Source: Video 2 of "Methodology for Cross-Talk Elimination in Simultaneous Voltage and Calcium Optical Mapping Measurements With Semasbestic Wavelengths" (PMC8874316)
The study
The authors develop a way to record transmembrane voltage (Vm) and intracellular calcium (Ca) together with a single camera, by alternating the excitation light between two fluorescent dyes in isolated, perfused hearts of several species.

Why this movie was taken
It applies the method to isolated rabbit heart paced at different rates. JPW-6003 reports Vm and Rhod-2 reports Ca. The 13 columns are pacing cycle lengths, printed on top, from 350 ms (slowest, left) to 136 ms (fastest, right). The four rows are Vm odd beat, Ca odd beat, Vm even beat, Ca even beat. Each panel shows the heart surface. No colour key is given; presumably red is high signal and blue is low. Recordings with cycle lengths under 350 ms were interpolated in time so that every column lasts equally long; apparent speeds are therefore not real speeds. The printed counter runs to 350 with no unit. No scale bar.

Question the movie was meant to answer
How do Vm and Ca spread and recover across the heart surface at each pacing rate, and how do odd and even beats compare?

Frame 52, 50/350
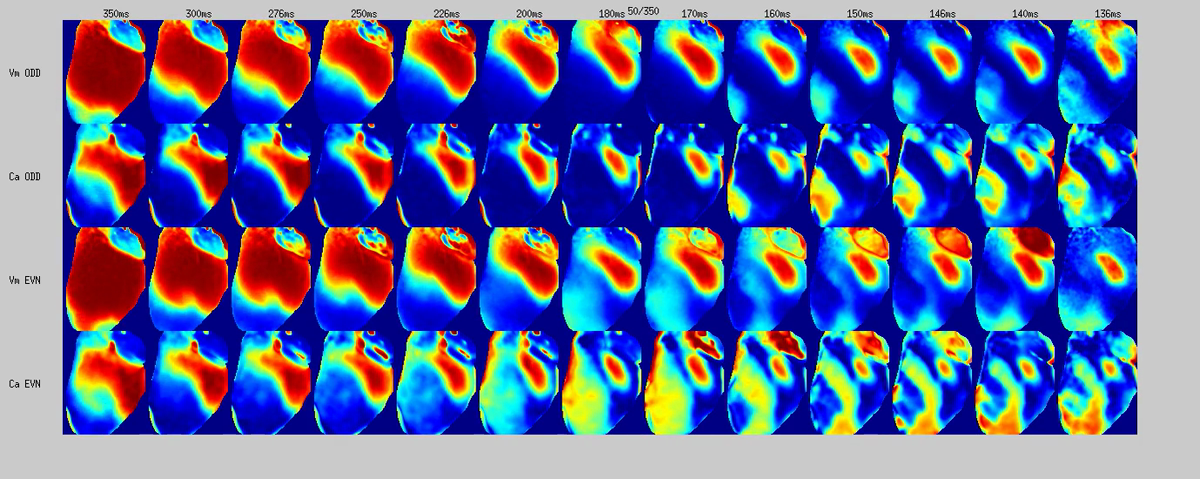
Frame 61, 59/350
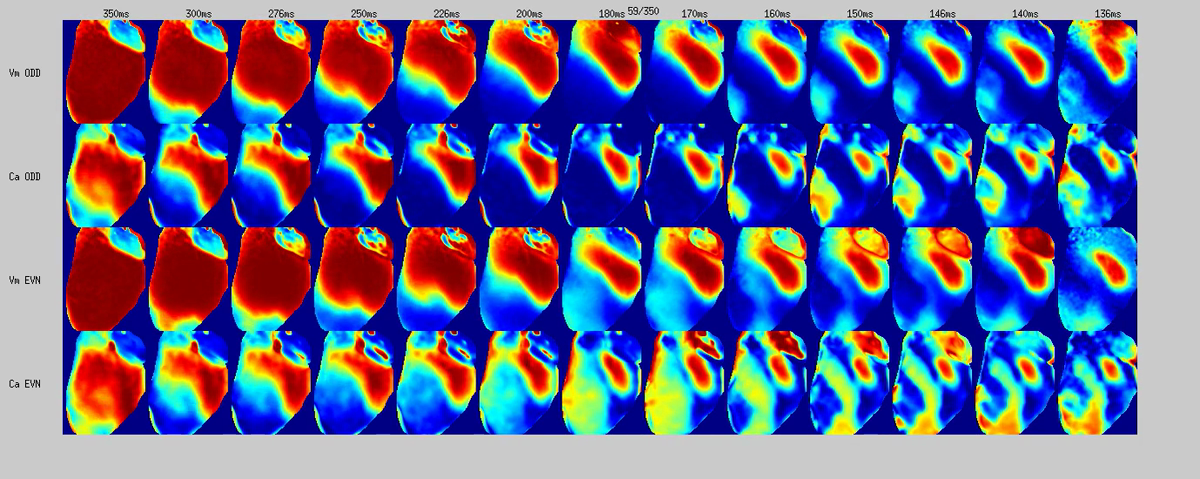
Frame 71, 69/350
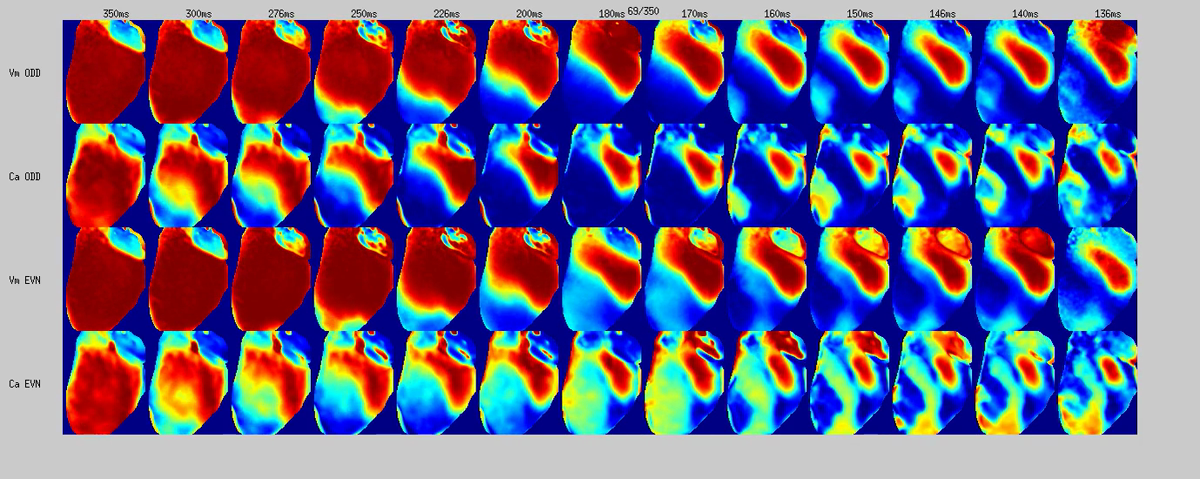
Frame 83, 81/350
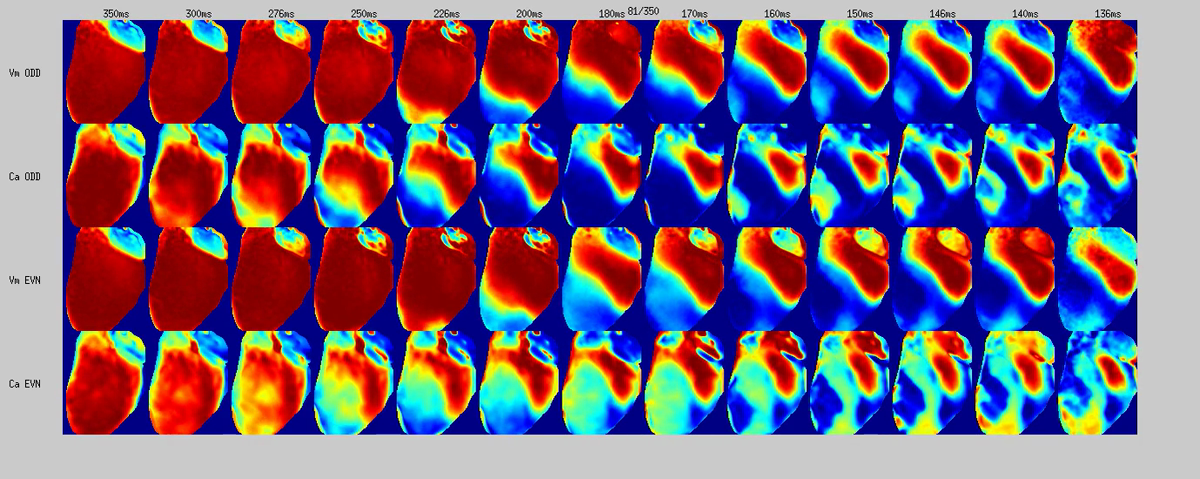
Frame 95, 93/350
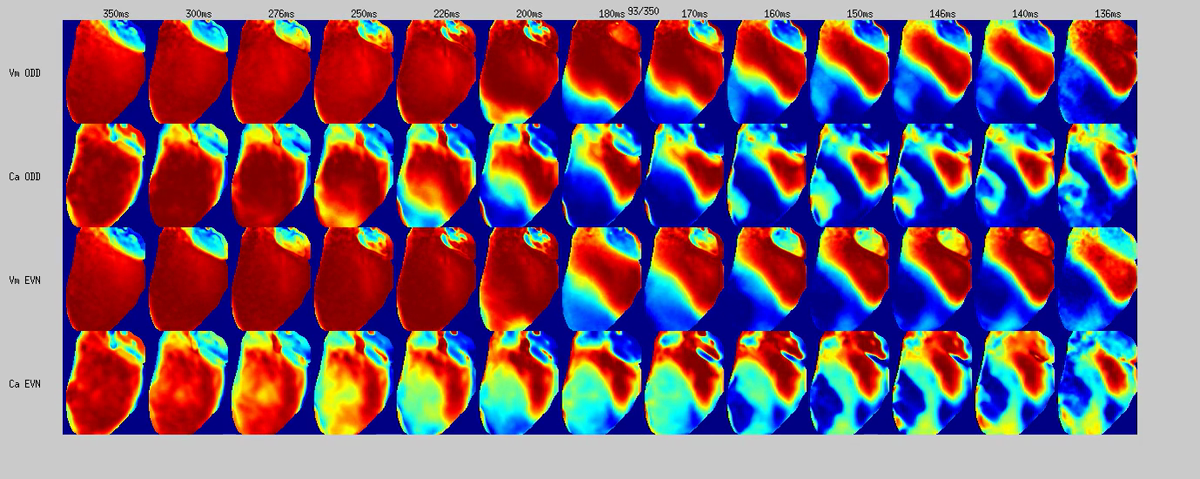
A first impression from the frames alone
Lower ventricle is excited almost together and its Ca brightens in place ahead of the main Ca front. Frames: Ca rises as a diffuse area in already depolarized lower muscle while lower-Ca tissue separates it from the main Ca front, repeated at several rates. Earlier measurements at 350 ms gave about 25-33 ms for the wave to reach mid-ventricle but only about 7 ms over a similar distance beyond, and a Vm-to-Ca lag of 13-15 ms there against 5-6 ms in the upper ventricle. Inference: activation may break through from deeper layers or Purkinje fibres, and the longer lag may reflect depth pooling or slower coupling between excitation and release. The lag difference is unexplained.

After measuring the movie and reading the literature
Lower heart fires faster; calcium lag maybe optical
In one surface-paced rabbit heart the electrical wave crossed the lower half of a measured line about twice as fast as the upper half, and calcium trailed it most in mid-ventricle, a pattern that may come largely from the wave tilting through the wall and from red and green light sampling different depths, although this was not tested directly.

What cannot be settled comes first. Cause would need electrodes through the wall, ablation of the inner surface, matched optical depths or another pacing site. None is available, and both movies probably show one heart (r = 0.998).

The heart is paced on its surface near the top. The wave spreads as an ellipse, then gains speed: the second half of a line to the lower left is crossed 2.2-2.5 times faster than the first in 12 of 12 panels from 350 to 200 ms. The first reader was right about this, but the lower ventricle is not excited together. Activation stays ordered over 10-11 ms at 350 ms.

The calcium claim is weaker. A separate early area is absent in both 350 ms panels. It appears in even beats at 4 of 6 rates, only about 0.6-2.6 ms deep, and barely in odd beats. Each signal was sampled every 4 ms. The effect grows where alternans leaves calcium high before a small rise. Mostly, calcium forms a plateau behind a fast voltage wave.

The lag is a hump in 10 of 10 measurable panels: short at the focus, 11-17 ms longer in mid-ventricle, then 3-5 ms shorter near the apex. Steepest-rise timing shrinks the contrast, though it is unreliable at the focus. Away from the focus, lag covaries with surface speed more than with distance in most panels.

One ordinary reading is unequal depth. Voltage uses 660 nm light, calcium 550 nm, and a related red dye in rabbit heart samples about 2 mm. Deep muscle fires late near a surface electrode and early farther off, so the deeper voltage signal would shorten, then lengthen, the lag. A toy wall with one fixed release delay shows this direction only when depths differ. It is an incomplete match: the median rise over 162 settings is 6.5 ms, only 25 reach 10 ms, and the fall toward the apex is not reproduced. Breakthrough from deep layers may contribute, yet voltage shows no separate minimum in 12 of 12 panels. A real local coupling delay remains possible.

The source paper plots alternans for whole hearts, not activation or lag, and its Fig 3 addresses crosstalk in voltage-only recordings. The nearest paper opened, PMC4400155, covers the depth effect without calcium. What is left is a lag hump in one heart: a new case of a known kind, of modest interest.

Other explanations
(a) Deep or Purkinje breakthrough adding to the speed change (about 40%, not exclusive). For: local fast spot; lag tracks speed; the largest toy lag rises include a fast inner layer. Against: Vm has no separate local minimum there in 12 of 12 panels; fibre rotation alone speeds the toy wave. Deciding tests were not possible.
(b) Truly slower voltage-to-Ca-release coupling in mid-ventricle (about 25% as a contributor). For: the hump exceeds most toy results and its apical fall is not reproduced; the supplement blames inadequate perfusion for repolarization gradients. Against: lag covaries with surface speed; the odd-beat lag is similar from 350 to 200 ms.
(c) The separate Ca area as a display, smoothing and alternans effect (about 75%). For: 0 of 2 panels at 350 ms, largest in even beats with raised starting Ca. Against: position is stable over thresholds and in Video 1.
(d) The 2 ms offset between alternate frames: shifts all pixels equally, cannot make the pattern. Voltage leakage into the Ca channel: Fig 3 shows small residual Vm, up to about 0.4% dF/F peak-to-peak against about 5-10%, and that figure measures long-pass bands, not the 575-610 nm Ca band; it cannot be excluded as a small local bias, but no test of it was possible.

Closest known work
Nearest opened: PMC4400155, rabbit heart, near-infrared dye, epicardial pacing: same depth weighting and distance-dependent wave profile; no Ca channel. PMC5655020 (opened): same group and dyes, base-paced rabbit hearts, 350-140 ms, near-identical layout; alternans only, no activation or lag map in the passages read. PMC4164003 (passages): scattering distorts optical upstrokes. Not opened: PMC6798176, PMC8677726, PMC6010581. Left as new: only a description of a mid-ventricle Vm-Ca lag hump in one heart, covarying with surface speed. The literature search was limited to open papers and ten queries or fewer, so absence in print is not shown.

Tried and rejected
Near-simultaneous lower activation: rejected, ordered isochrones over 10-11 ms. Separate early Ca area at 350 ms: 0 of 2 panels, while the same finder detects the pacing focus in Vm and Ca. VF* as proof of breakthrough: non-specific. Equal-depth toy: flat lag, fails. Unequal-depth toy: partial only; 25 of 162 sets reach a 10 ms rise, and its apparent falls are not a true hump. Lag growing simply with distance: rejected away from the focus (rho -0.18 to 0.06 in 9 of 12 panels; 0.20-0.38 in the three others, 250, 226 and 200 ms even). Video 1 as independent replication: rejected.

